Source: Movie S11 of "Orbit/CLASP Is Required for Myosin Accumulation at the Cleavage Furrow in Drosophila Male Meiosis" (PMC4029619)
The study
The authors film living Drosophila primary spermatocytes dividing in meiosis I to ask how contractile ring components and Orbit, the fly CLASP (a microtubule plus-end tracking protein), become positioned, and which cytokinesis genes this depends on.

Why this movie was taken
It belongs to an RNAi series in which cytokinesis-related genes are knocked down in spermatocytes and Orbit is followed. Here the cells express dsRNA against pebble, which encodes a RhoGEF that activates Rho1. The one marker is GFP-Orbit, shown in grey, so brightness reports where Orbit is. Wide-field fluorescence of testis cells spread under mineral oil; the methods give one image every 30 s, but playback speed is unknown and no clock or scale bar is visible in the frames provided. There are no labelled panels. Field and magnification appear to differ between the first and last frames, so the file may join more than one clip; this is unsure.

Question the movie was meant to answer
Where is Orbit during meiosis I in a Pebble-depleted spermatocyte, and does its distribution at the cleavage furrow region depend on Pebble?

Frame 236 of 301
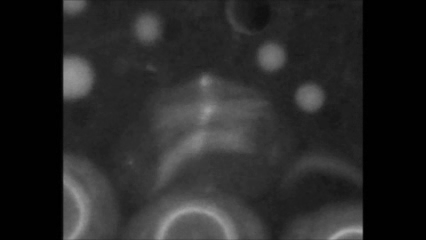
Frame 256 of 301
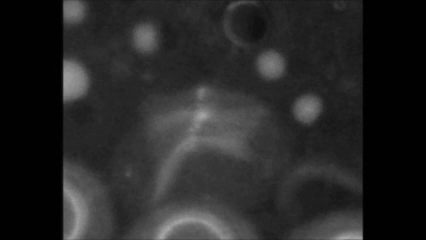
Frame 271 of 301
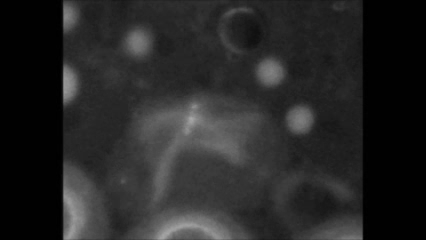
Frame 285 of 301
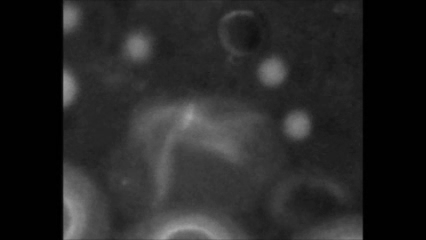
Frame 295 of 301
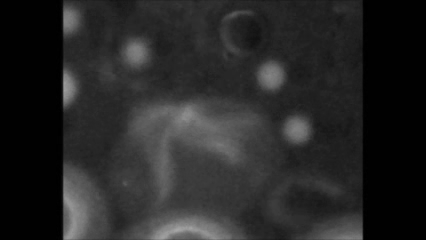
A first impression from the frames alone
The midzone bows to one side and folds into an inverted V without a visible cleft. Seen: the band on the neighbour side bends into a sharp arch, and its apex moves to the equatorial focus near the free cortex. By 285-295 one arm runs almost parallel to the original equatorial plane, while the other stays oblique. The polar point does not follow, so the midzone ends well off the pole-to-pole line. The space under the arch holds cytoplasm rather than a dark cleft. Inference: without a ring to centre and squeeze the bundles, they may zip together and be pulled sideways. They might also buckle, because bending is strongest after pole separation stops (about 211), as expected if bundles keep growing or sliding while the poles are held. Spindle roll or a one-sided furrow in another plane remain alternatives.

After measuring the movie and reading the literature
Spindle midzone folds sideways when cytokinesis fails
In one filmed fly spermatocyte depleted of Pebble, the microtubule bundles midway between the poles fold and merge at one side of the cell, although no cleft is seen cutting in under the fold.

What could not be tested comes first: the cause. Only one pole is trackable, there is no z-stack or membrane marker, and controls were seen only as figures.

In a normal fly spermatocyte the furrow squeezes the microtubule bundles into one central spindle, and the control tubulin series narrows from both sides. In this one Pebble-depleted cell the bundles also come together, but near one edge.

The observation holds. The movie is one clip of about 30 distinct images, so the event rests on eight images of one cell. The neighbour-side band bends smoothly: arc-to-chord rises from 1.05 at frame 195 to 1.47 at 275, and the apex angle closes from 146 to 90 degrees. Orbit spots on the cortex, upper band and lower band line up and merge by 285. From 205 to 275 the lower band travels about 35 pixels toward the free cortex, while the cortical spot moves inward about 6, measured against either a droplet or the polar spot. Later the merged spot lies 11-15 pixels further in relative to the polar spot, so a shallow free-side ingression is not excluded. The space under the arch has the brightness of cytoplasm. A faint spot on the neighbour side fades without approaching, though it may partly belong to the neighbouring cell.

A bow recurs in two of five movies opened. In S5, a Pebble-depleted cell with labelled tubulin, the interior bundle bows to one side before a furrow is visible. One of two readable cells in S8 shows a weaker arch. Full merging at the cortex recurs in none. Fig 7E (pav RNAi) shows a V pointing toward its neighbour, so a push from a neighbour is not needed to explain the direction in every cell.

My preferred reading, at about 40%, is lateral merging onto the surviving cortical focus. Three results speak against it as a full account: S5 later furrows on both sides, its bundle breaks up rather than merging, and bending in S11 begins while the far focus is still visible. The first reader's 'without a ring' is too strong, since myosin rings form in 31 of 31 cells before being lost. Buckling is a serious rival, and a furrow in another plane remains possible; a control also arches late.

The paper prints this fold in Fig 7F and reports that the interior central spindle is disrupted; I found no description of the fold. The literature search covered only titles and abstract openings. This is a modest single-cell extension of a known failure phenotype.

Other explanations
1. Compressive buckling of growing or sliding bundles between held poles (about 30%). For: arc/chord rises to 1.47; the S5 bundle bows early between two visible asters. Against: nothing decisive; the key test, arc length against pole distance, cannot be run in S11. Bending began before the claimed stop at 211, so that timing argument is weak. Buckling may start the bend and merging finish it.

2. Ordinary telophase geometry, or a one-sided furrow in another plane (about 20%). For: control Orbit arms arch around the ring at 40 min in Fig 5A; anillin RNAi gives a V with a real cleft; the free-side cortex is 11-15 px further in by the end relative to the polar spot. Against: no cleft or equatorial narrowing in the plane seen.

3. Roll, tilt or focus change (about 10%). For: focus drifts, as the polar spot sharpens and a nucleus blurs. Against: roll alone cannot turn a straight band into a 90-degree fold; roll of an already bowed band can exaggerate it.

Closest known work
PMC4029619 (source; the only paper opened and the nearest known): this same cell is pictured folded, and central spindle disruption in Pebble RNAi is stated. Left as new: the measured one-sided fold and the order of merging in this single cell.

Abstract openings only, none opened: PMC2654139 (grasshopper spermatocyte spindles folded at the equator by micromanipulation; similar shape, but imposed by hand). PMC13081819 (mammalian midzone bundles are mechanically coupled sideways; makes coordinated collapse plausible, different system). PMC5177604 (local ECT2 targeting gives unilateral furrowing; concerns the furrow). PMC4006750 and PMC4631508 (GOLPH3 and exocyst mutants in fly spermatocytes; failed cytokinesis, folding not mentioned in the openings). Their full texts could contain similar folds.

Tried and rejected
Splice or magnification jump: rejected, one clip of 30 images. Threshold outlines of the cell: too close to background. Arc length at 285-295: trace jumps to merged bundles. Pole-to-pole length: only one polar spot trackable, so buckling is untested. Anillin RNAi as replicate: rejected, its V encloses a real cleft. Feo RNAi: other distortions. Movie S4 (pav): unreadable for this.

